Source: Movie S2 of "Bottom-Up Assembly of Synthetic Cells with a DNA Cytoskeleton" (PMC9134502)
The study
The authors build artificial cytoskeleton-like filaments from DNA, for use inside cell-sized lipid vesicles, and test how their behaviour can be controlled. No living cells are involved. The filaments are hollow DNA nanotubes that self-assemble from tiles, each made of five short DNA strands.

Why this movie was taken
It is part of tests of how molecular crowders affect the filaments. It films single-tile ("st") filaments, made of one type of tile with complementary sticky ends, with polyethylene glycol as the crowder (8 kDa in the methods; the text gives 20 mg/mL for crowders). Imaging is probably confocal fluorescence. Signal should be the filaments' own label, Cy3 in the paper's similar images, shown there in orange. The sample is probably in bulk solution rather than in vesicles, but this is not stated for this movie. Frame interval, scale, any panel layout and the moment of crowder addition are not stated. Title-card frames carry no data.

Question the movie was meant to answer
Does polyethylene glycol change the appearance or arrangement of the DNA filaments, and if so, how?

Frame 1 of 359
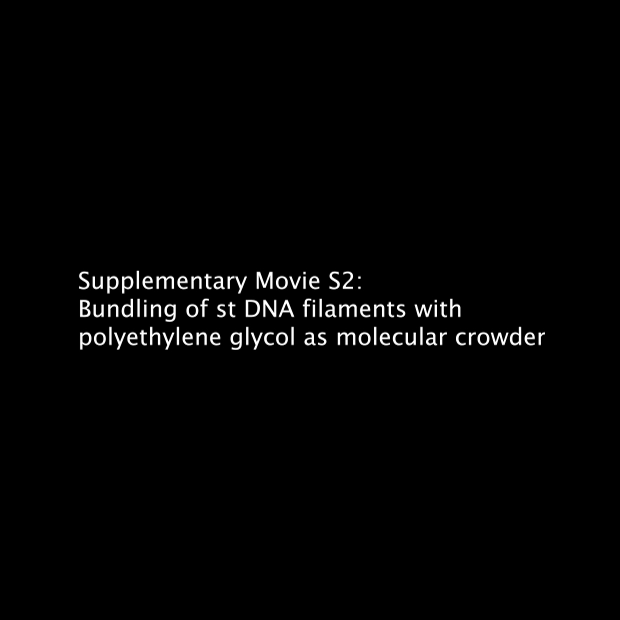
The system is a synthetic stand-in for a cytoskeleton: hollow DNA nanotubes, each built from copies of a single five-strand tile whose complementary sticky ends pair with those of its neighbours. In other work, such tubes are roughly ten nanometres wide, grow to micrometres long, and are stiff enough to bend only gently as thermal motion jostles them. Their phosphate backbones are negatively charged, so the tubes normally repel one another, with cations in the buffer screening part of that repulsion, and they tend to stay dispersed.

Polyethylene glycol should shift this balance without binding the DNA. Its coils cannot fit between two closely spaced tubes, so tubes lying side by side free up volume for the polymer, whose osmotic pressure holds them together. This depletion attraction grows with contact length and so favours parallel bundles, much as crowders bundle actin in vitro. If it operates here, the Cy3 label, presumably the signal, should gather into fewer, brighter, stiffer strands with emptier solution between them.

The state of the filaments is still unknown, because this frame is only a title card. Its word "bundling" gives the authors' conclusion; whether we will see bundles forming or already formed remains open.

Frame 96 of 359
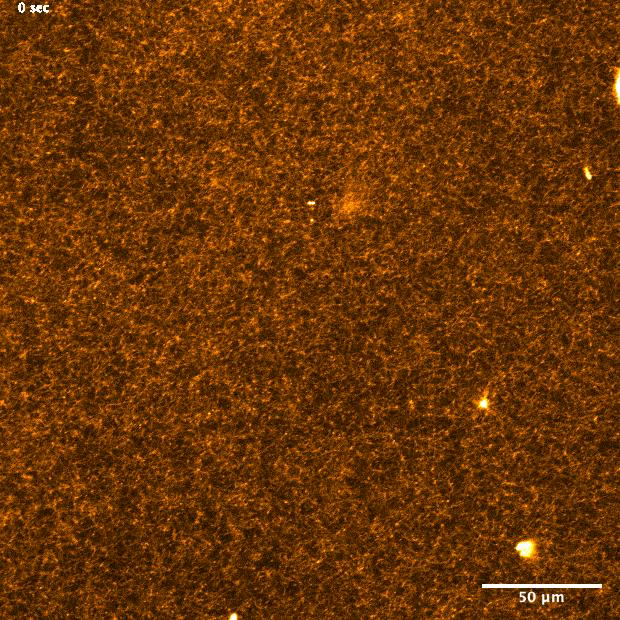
The DNA nanotubes start out dispersed, as a dense, fine mesh of short strands pointing in many directions and filling the roughly 260 µm field almost evenly. At the clock's 0 sec there are no long, thick bundles with cleared solution between them, so any large-scale bundling still lies ahead. Charge repulsion and thermal motion probably keep the tubes apart at this stage. A single tube is far thinner than the light microscope can resolve, so each visible strand, a few micrometres long, could be one tube or a small group already lying side by side.

A few compact clumps are far brighter than the mesh, and one has short spikes radiating from it. These are probably tubes or misassembled tiles stuck together during preparation, though dye precipitate is possible. Zero on the clock need not mark the moment polyethylene glycol was added, so the crowder may already be present and only beginning to act.

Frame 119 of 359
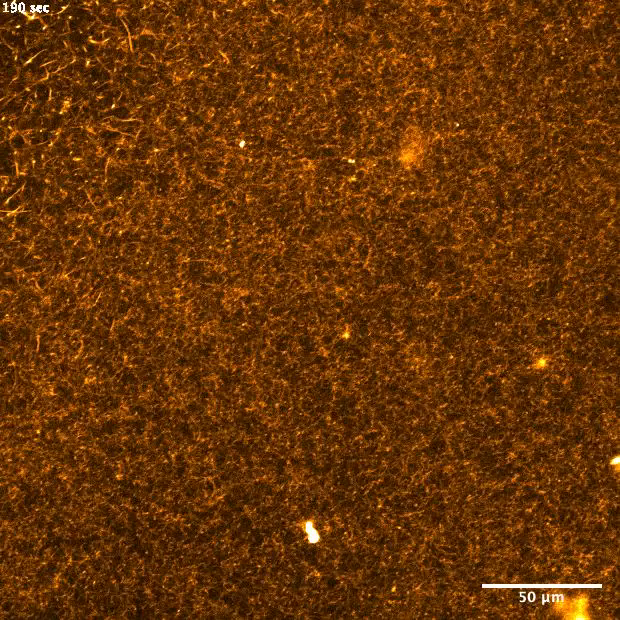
Depletion bundling has probably begun, but only locally. After two minutes with little change in the mesh, a few short, bright bundles appear in the extreme upper left corner at 140–150 sec. By 190 sec they reach some 50–60 µm into the field and, more sparsely, about 100 µm down the left edge. There, tubes seem to have merged side by side into curved bundles, often around 10 µm long, with emptier solution between them. Elsewhere the mesh stays fine and dense.

Such an uneven start suggests that polyethylene glycol is arriving from that side, so tubes bundle where its concentration becomes high enough. The whole sample is also flowing: mesh and clumps drift up and to the right, the clumps by about 30–50 µm over the interval, perhaps stirred by crowder addition. Some bundles could therefore have been carried in already formed. However, between 160 and 190 sec the clumps move only about 4–5 µm while the bundled zone advances several times farther, favouring conversion in place as the crowder diffuses in.

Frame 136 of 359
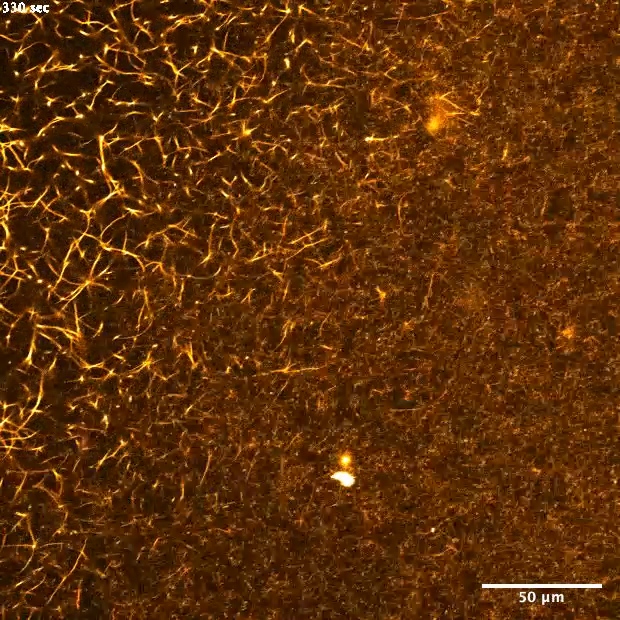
The DNA nanotubes are now bundling in a broad wave that spreads from the upper left, so the local onset has become large-scale reorganisation. By 330 sec, dense bundles extend about 150–160 µm along the top edge, with scattered ones to about 190 µm, and down nearly the whole left side, while the right and lower right remain fine mesh. The front advances diagonally at roughly 0.7 µm per second. The clumps drifted only about 15–30 µm, up and to the right, so the downward spread runs against the flow. That strengthens the case for conversion in place. The pace is plausible for diffusion of an 8 kDa polymer, although flow and salt arriving with it could contribute.

Just ahead of the front, on the upper left side of the lone bright clump, the mesh first coarsens into short strands around 280 sec. Some 20–60 µm from the clump these become distinct bundles within about 50 seconds as the solution between them empties; beside the clump itself the strands are still short. Neighbouring tubes are probably zipping together side by side. Many bundles are 10–20 µm long and meet at forks or star-shaped junctions, probably where tubes are shared between bundles and entanglement prevents full alignment. The bundled corner already shifts only about 5 µm while the mesh ahead of it drifts 15–25 µm, so linked bundles probably resist the flow.

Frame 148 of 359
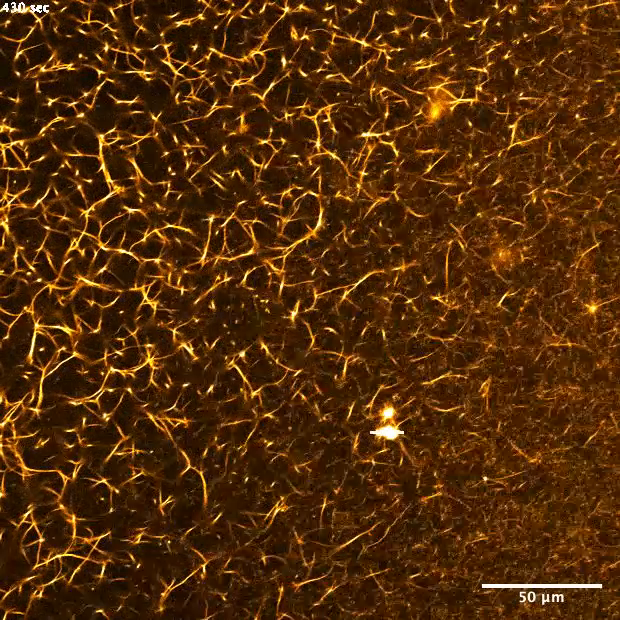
Bundling has now crossed roughly 60% of the field, and the bundles behind the front are linking into a network that barely moves. Between 330 and 430 sec, distinct bundles appear around the lone clump and reach toward the upper right, while the far right edge, the lower right and part of the bottom still hold much fine mesh. Around the clump, the tubes repeat the earlier sequence: the mesh coarsens by about 360–380 sec, then short bundles brighten and lengthen as free strands thin out. Polyethylene glycol is therefore probably still spreading.

Established bundles at the upper and middle left keep nearly the same positions and shapes, shifting only about 1 µm, yet the lone clump moves roughly 25–30 µm, slowing after 400 sec as bundles form around it. Shared tubes and entangled junctions probably turn the suspension into a weak gel, although depletion could also press bundles onto the glass, or the flow itself may be fading. Some connected paths now run 40 µm or more, probably through neighbouring bundles joining end to end or overlapping.

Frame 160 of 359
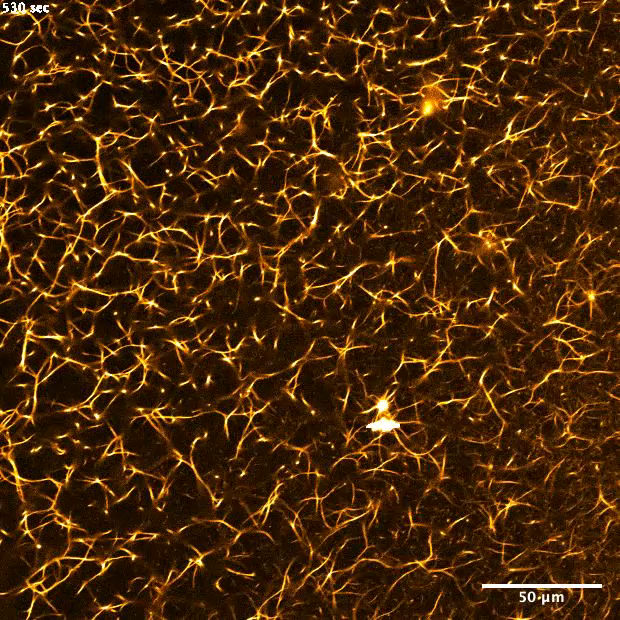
Bundling now reaches about nine tenths of the field, turning the last large reserve of dispersed nanotubes, on the right and lower right, into a connected network. Around the lone clump and to its right, the mesh coarsens by 450–460 sec, distinct bundles stand out by 480–500 sec, and many join into branched paths by 530 sec as the haze between them fades. Free tubes are probably being drawn into bundles. The displayed Cy3 signal falls by nearly a tenth over the interval, so some DNA may also be leaving the focal plane or be hidden by saturation in bright bundles. Some fine mesh persists at the lower right, where polyethylene glycol would arrive last.

Bundles also radiate from the clumps, including the spiky one near the right edge. Clumps may act as seeds or simply as junctions that catch passing bundles.

The clumps now move only about 2–4 µm, mainly up and left. Older bundles shift left by 1–3 µm, but those on the left also move slightly down while those on the right move up. Trackable parts of the network converge by nearly 2% in area, with shear and rotation of similar size, so both slight contraction and fading flow are plausible; a stage drift would shift everything equally. The older bundles look no thicker, although their apparent width, near 1.2 µm, is close to what the image can resolve.

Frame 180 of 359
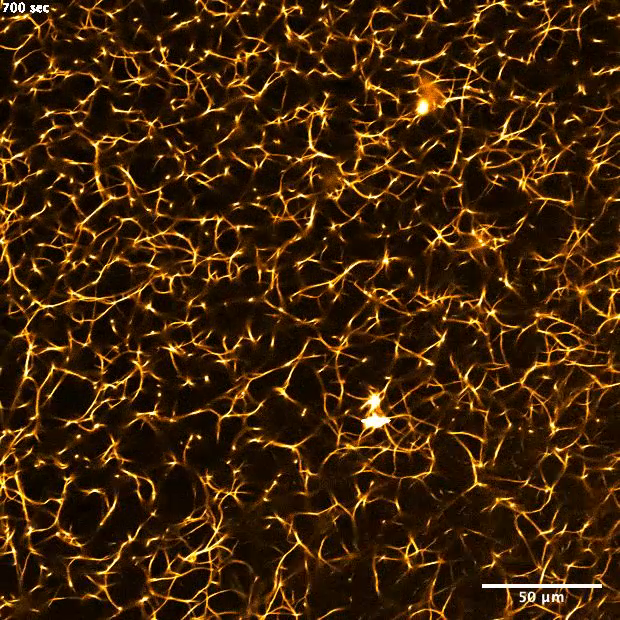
The lower right, the last area of fine mesh, now completes most of its conversion, so bundled nanotubes form a network across the whole field. There, the haze of short strands fades strongly by about 610 sec and keeps thinning to 700 sec, while bundles brighten and their total length rises by nearly half. By 610–640 sec some have joined at a Y-shaped junction right of the lone clump, and it persists to 700 sec. Free tubes are therefore still being collected on the right, though few remain.

On the left, the network is rearranging more than growing. The lone clump and the spiky one near the right edge shift about 4 µm, mainly left, and the lower right network about 5 µm left and up. Many upper-left junctions move only 1–3 µm, while bundles at the lower left move 4–6 µm downward around widening gaps, perhaps partly leaving the focal plane. Stage drift alone cannot produce such uneven motion. Overall the network converges by about 2% in area, mostly before 610 sec, which fits slight contraction as depletion pulls crossing bundles into more contact. Microtubule networks with polyethylene glycol can contract by about 7% even without motors (PMC8264947). However, shear is equally large, so residual flow probably contributes. Most older bundles look no thicker, probably because shared tubes and junctions hold them apart.

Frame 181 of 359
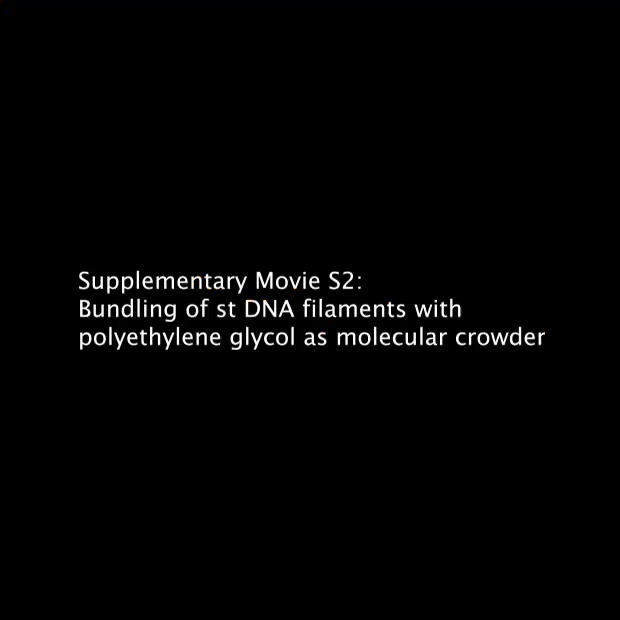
The DNA nanotubes have not changed: the title card has returned, so the loss of signal says nothing about bundles dissolving. Their last observed state is the connected network at 700 sec, with dark solution between the bundles. As this card falls halfway through the file, the recording is probably about to repeat. If fine mesh reappears with the clock back near zero, that would be a replay, not evidence that bundling reverses.

The run so far answers the main question: with polyethylene glycol, nanotubes go from a dispersed mesh to a branched network of bundles within about ten minutes. Depletion attraction remains the likely cause, but this movie has no crowder-free control and cannot separate it from a change in salt. Nor does it show whether the network would keep coarsening after 700 sec or come apart if the crowder were diluted.

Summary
Single-tile DNA nanotubes, charged and probably held apart by repulsion, are pulled side by side once polyethylene glycol is present, most likely by depletion attraction: the polymer gains free volume when tubes pack together. At 0 sec the tubes form a fine, dispersed mesh with a few compact clumps. Little changes until about 140–160 sec, when bundles appear in the upper left corner, reaching 50–60 µm into the field and about 100 µm down the left edge by 190 sec. Bundling then spreads diagonally as a wave at roughly 0.7 µm per second, covering about a third of the field by 330 sec, 60% by 430 sec and 90% by 530 sec. In each region the mesh first coarsens, then distinct bundles brighten as the solution between them empties, and bundles join at forks and star-shaped junctions. Early bulk flow fades as the network connects. The lower right converts last, mostly by about 610 sec, though its haze keeps thinning to 700 sec. Meanwhile the network shifts by a few micrometres, and older bundles look no thicker. The second half of the file replays the same recording, so the mesh does not truly return.

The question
Yes: with polyethylene glycol, the filaments change from an even mesh of fine strands into a branched, connected network of brighter bundles separated by dark solution. The movie answers how their arrangement changes clearly, in frame 96 (0 sec, mesh), 119 (190 sec, local onset), 148 (430 sec, mesh and network side by side), 160 (530 sec, nearly complete) and 180 (700 sec, network throughout). It answers the cause only partly. There is no crowder-free control, the moment of addition is unknown, and salt arriving with the polymer could contribute. The title card naming polyethylene glycol gives the authors' attribution, not independent evidence.

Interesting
Bundling travels as a front, downward against the clumps' drift and with little sign of slowing across the field. This could mean tubes bundle wherever the crowder crosses a threshold concentration. I am fairly confident of the front, less so of the threshold. Co-imaging labelled polyethylene glycol, with premixed samples across a concentration series and a buffer-only addition, would test both.

Older bundles keep the same apparent width, near 1.2 µm, and stay joined at junctions instead of merging into fully parallel bundles. Shared tubes may trap the network as a gel, or free tubes may simply run out. I am only moderately confident of arrest, because that width is close to what the image can resolve. The displayed signal also falls by about a third, although still-dispersed mesh at the upper right kept its signal to 330 sec. Bleaching is therefore unlikely to explain most of the loss; bundles may leave the focal plane or saturate the display. Varying tube length and density, photobleaching recovery, stacks in depth and bead microrheology would separate these.

After 430 sec, different parts of the network move by unequal amounts and in different directions, with a net convergence of about 2% in area between 430 and 530 sec and again by 700 sec, slowing after 610 sec. Depletion might contract the network without motors, as reported at about 7% for microtubules with polyethylene glycol (PMC8264947). Shear of similar size means residual flow is also involved, so my confidence is low to moderate. Tracking junctions and inert beads together in three dimensions, in a sealed chamber, would show whether the network converges independently of the fluid.

